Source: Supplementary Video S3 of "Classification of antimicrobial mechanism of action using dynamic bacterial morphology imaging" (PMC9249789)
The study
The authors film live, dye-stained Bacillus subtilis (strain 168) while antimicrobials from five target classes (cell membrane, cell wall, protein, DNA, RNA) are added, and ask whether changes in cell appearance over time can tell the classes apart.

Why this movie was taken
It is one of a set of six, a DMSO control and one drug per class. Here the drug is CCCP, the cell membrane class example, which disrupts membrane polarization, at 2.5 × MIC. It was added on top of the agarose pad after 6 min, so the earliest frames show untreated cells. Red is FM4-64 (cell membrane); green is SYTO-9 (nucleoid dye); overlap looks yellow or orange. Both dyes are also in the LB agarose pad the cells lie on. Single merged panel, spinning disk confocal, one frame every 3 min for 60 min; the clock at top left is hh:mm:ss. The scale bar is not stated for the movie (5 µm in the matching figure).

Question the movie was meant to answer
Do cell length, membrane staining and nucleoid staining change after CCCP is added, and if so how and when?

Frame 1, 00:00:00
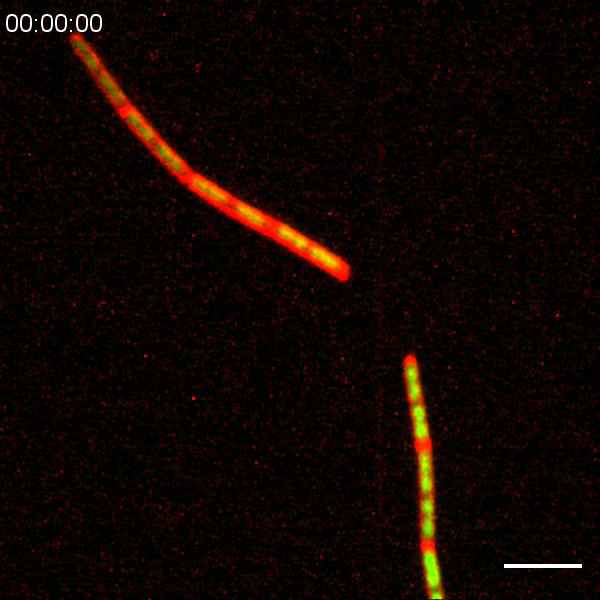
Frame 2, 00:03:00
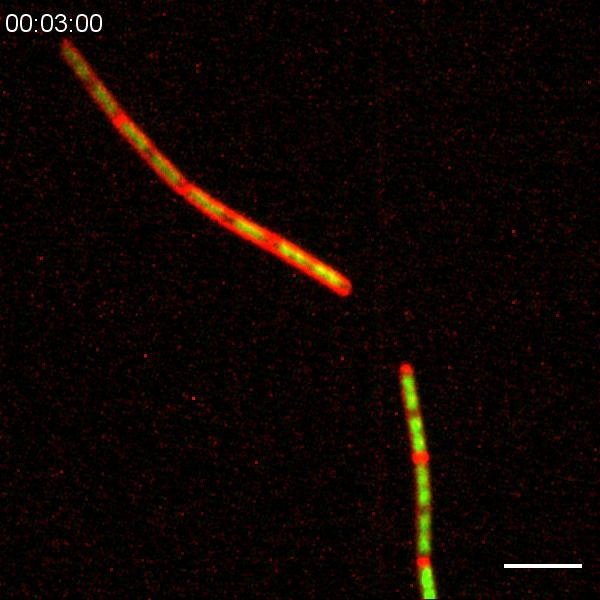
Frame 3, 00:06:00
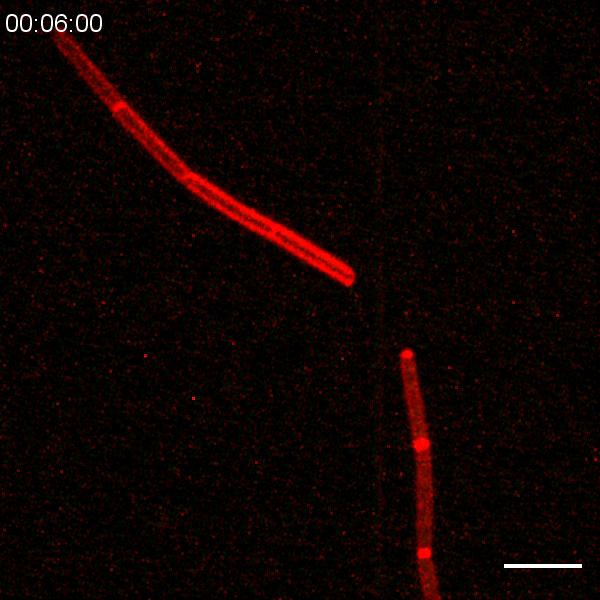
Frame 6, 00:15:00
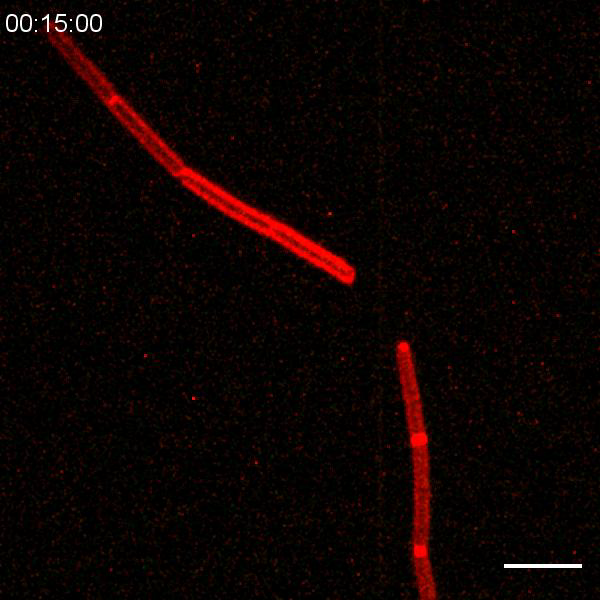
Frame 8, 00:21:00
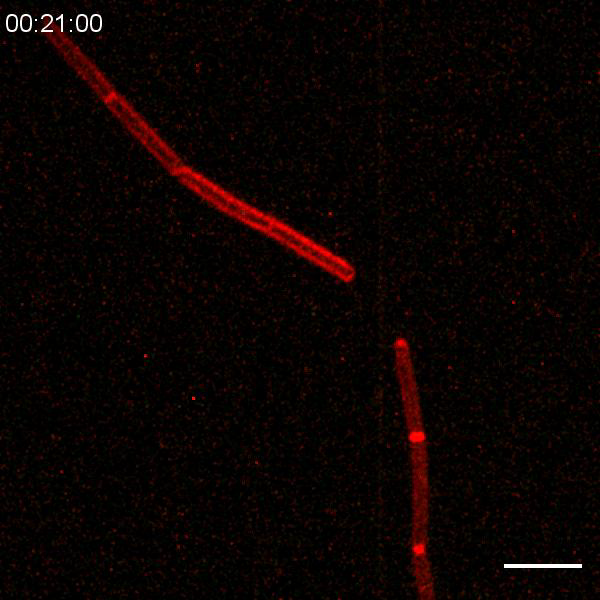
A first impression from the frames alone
SYTO-9 is lost from every compartment within one 3 min interval, and the residual trace then fades at different rates in the two chains. Seen: bright lobes at 3 min are almost gone at 6 min in every visible cell. The notes record about 4% of the signal left, still following the earlier lobes. They also record that by 12-15 min the lobe pattern is lost in the lower chain, which began brighter, while it is only weaker in the upper chain. Established: SYTO-9 is cationic and CCCP is a protonophore not known to form pores. SYTO-9 is also in the pad, so it could re-enter. Inference: a uniform detector change should preserve the ranking of the chains, so the faster late loss in the initially brighter chain points to cell-dependent retention. Nucleoid stain could then act partly as a reporter of membrane potential, not only of DNA. Direct quenching or competition by CCCP, or altered DNA binding, could also contribute. The late signal is near background, so the ranking is fragile.

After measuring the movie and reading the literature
Membrane drug switches off a bacterial DNA stain
Within three minutes of adding a drug that discharges the bacterial membrane, a green DNA stain lost about 96% of its displayed glow in 4 of 4 measured cell compartments; the paper already reports this and shows the DNA stays, and a claimed difference in later fading between two chains of cells was not established.

Protonophores such as CCCP discharge the bacterial membrane without making large holes. The movie asks what this does to cell length, membrane stain and nucleoid stain. The striking event is the nucleoid stain: SYTO-9 almost vanishes between the second and third frames. In 4 of 4 measured compartments, in two chains, 3.4-4.4% of the displayed green remained. Background and red membrane signal barely changed, and 0 of 5 other movies shows the drop: frame 3 over frame 2 is 0.89-1.08 there and 0.06 here. The loss is therefore a response to treatment.

The first reader's subtler claim, that the residue fades faster in the brighter lower chain and so reveals cell-dependent retention, was not established. The residue is real and followed the former lobes in 3 of 4 compartments at 6 min. But in 4 of 4 later windows the interval for the chain difference includes zero. All four point estimates do lie in the claimed direction, and one lower compartment, lo1, faded faster early than lo2 and up3. Yet lo2 resembles the upper compartments, and by 12-15 min lobes are undetectable in 3 of 4 compartments, including one upper. If anything differs, it is compartments rather than chains, a few grey levels above a clipped background. One significantly negative lobe value (up2, 18-24 min) warns that errors there exceed their nominal size.

The paper already owns the main result. It calls the loss unexpected, finds it within three minutes, notes a high-contrast residue and shows DAPI-stained nucleoids still present. It plots single-cell residues with wide scatter, averaging about 0.2, higher than in this movie. It lists membrane potential, pH, ions and osmolarity as open causes. That SYTO-9 reports more than DNA is thus the authors' inference.

The mechanism is untested. Loss of potential-driven retention is my leading inference, slightly under even odds. Direct CCCP-dye interaction is a serious rival: CCCP lowers DiSC3(5) fluorescence without cells. Against it as sole cause, triclosan and nisin give the same loss. Against potential as sufficient, depolarizing peptides left many S. aureus cells SYTO-9-bright. The paper's own description of decondensed nucleoids after CCCP offers another reason for lobes to blur. A cell-free SYTO-9, DNA and CCCP test, and valinomycin with controlled potassium, would decide.

What remains unreported is how the residue loses its nucleoid pattern: one movie, four compartments, near the floor, and of low interest.

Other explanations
1. Direct quenching or complexing by CCCP. For: CCCP strongly lowers DiSC3(5) fluorescence in medium without cells (PMC4829611). Against: triclosan and nisin also abolish the signal; ampicillin cells lose it abruptly one by one. Cell-free test with SYTO-9 not available. About 20%.
2. pH, ions or osmolarity changing SYTO-9 brightness or binding. For: raised by the authors. No direct test. About 25%.
3. Laser, exposure or focus change at frame 3. For: no acquisition log; red does fluctuate in later frames. Against: background and red barely change at frame 3; replicate and DAPI still images agree. Under 3%.
4. Photobleaching. For: SYTO-9 signal falls 4-8% per 5 min in a plate reader (PMC4337318); moxifloxacin movie green also declines slowly, 52 to 18 over the hour. Against as the drop: frame 3/frame 2 is 1.08 in DMSO. Under 2% for the drop; plausible for the slow tail.
5. FM4-64 bleed-through or autofluorescence as the residue. For: at 60 min the red-bright septum was greener than its flanks (4.30 vs 2.24), and up3 residue followed red (r 0.48). Against at 6 min: septum 4.01 vs flanks 6.12 in green despite twice the red; r 0.03, 0.03, -0.11 in the other three compartments. It may feed the late floor.
6. Nucleoid decondensation. The paper describes decondensed DAPI nucleoids after CCCP in Fig 1, yet later says DAPI nucleoids were not significantly affected. Spreading DNA could erase residual lobes without dye redistributing. Untested here; about 25% as a contributor to loss of lobe contrast.
7. Chain-specific retention. For: lower-chain point estimates lower in 4 of 4 windows; lo1 faster. Against: 4 of 4 intervals include zero; lo2 is like the upper compartments and up2 loses its lobes. 10-15%.

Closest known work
PMC9249789 (source, opened) is nearest: same drug, dye, cells, drop, high-contrast residue, DAPI control and membrane-potential hypothesis. Left as new: only that the 6 min residue followed the old lobes in 3 of 4 compartments and was undetectable as lobes in 3 of 4 by 12-15 min.
PMC4829611 (opened, passages): B. subtilis; DiSC3(5) distribution follows potential, and CCCP lowers its fluorescence without cells. Different dye.
PMC6663011 (opened, passages): S. aureus; peptides depolarize, many cells still SYTO-9-bright at 30 min. Different organism and staining.
PMC4337318 (opened, passages): SYTO-9 signal loss 4-8% per 5 min; no CCCP match in passages.
PMC7494787 (opened, passages): species dependence of SYTO-9; no CCCP result in passages.
PMC12919939 (opened, no match for CCCP, potential, efflux).
PMC10679866 (not opened, abstract opening only): thioflavin T as a bacterial potential indicator.

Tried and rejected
A first red-mask measurement of the upper chain was contaminated by the clock text (constant saturated pixels and blue excess) and discarded for green; replaced by centreline strips and septum-bounded compartments. Rejected: codec memory, gain change at frame 3, bleed-through as source of the 6 min lobes. Positive check: the lobe correlation finds frame 1 against frame 2 in 4 of 4 (r 0.89-0.97, rank 1/60). The 3% spike-in is additive to a linear fit, so it shows scale and noise, not blind detection; lobe contrast under about 2-3% per frame cannot be excluded. Searches found no other paper pairing SYTO-9 loss with CCCP or potential; titles and abstracts only.

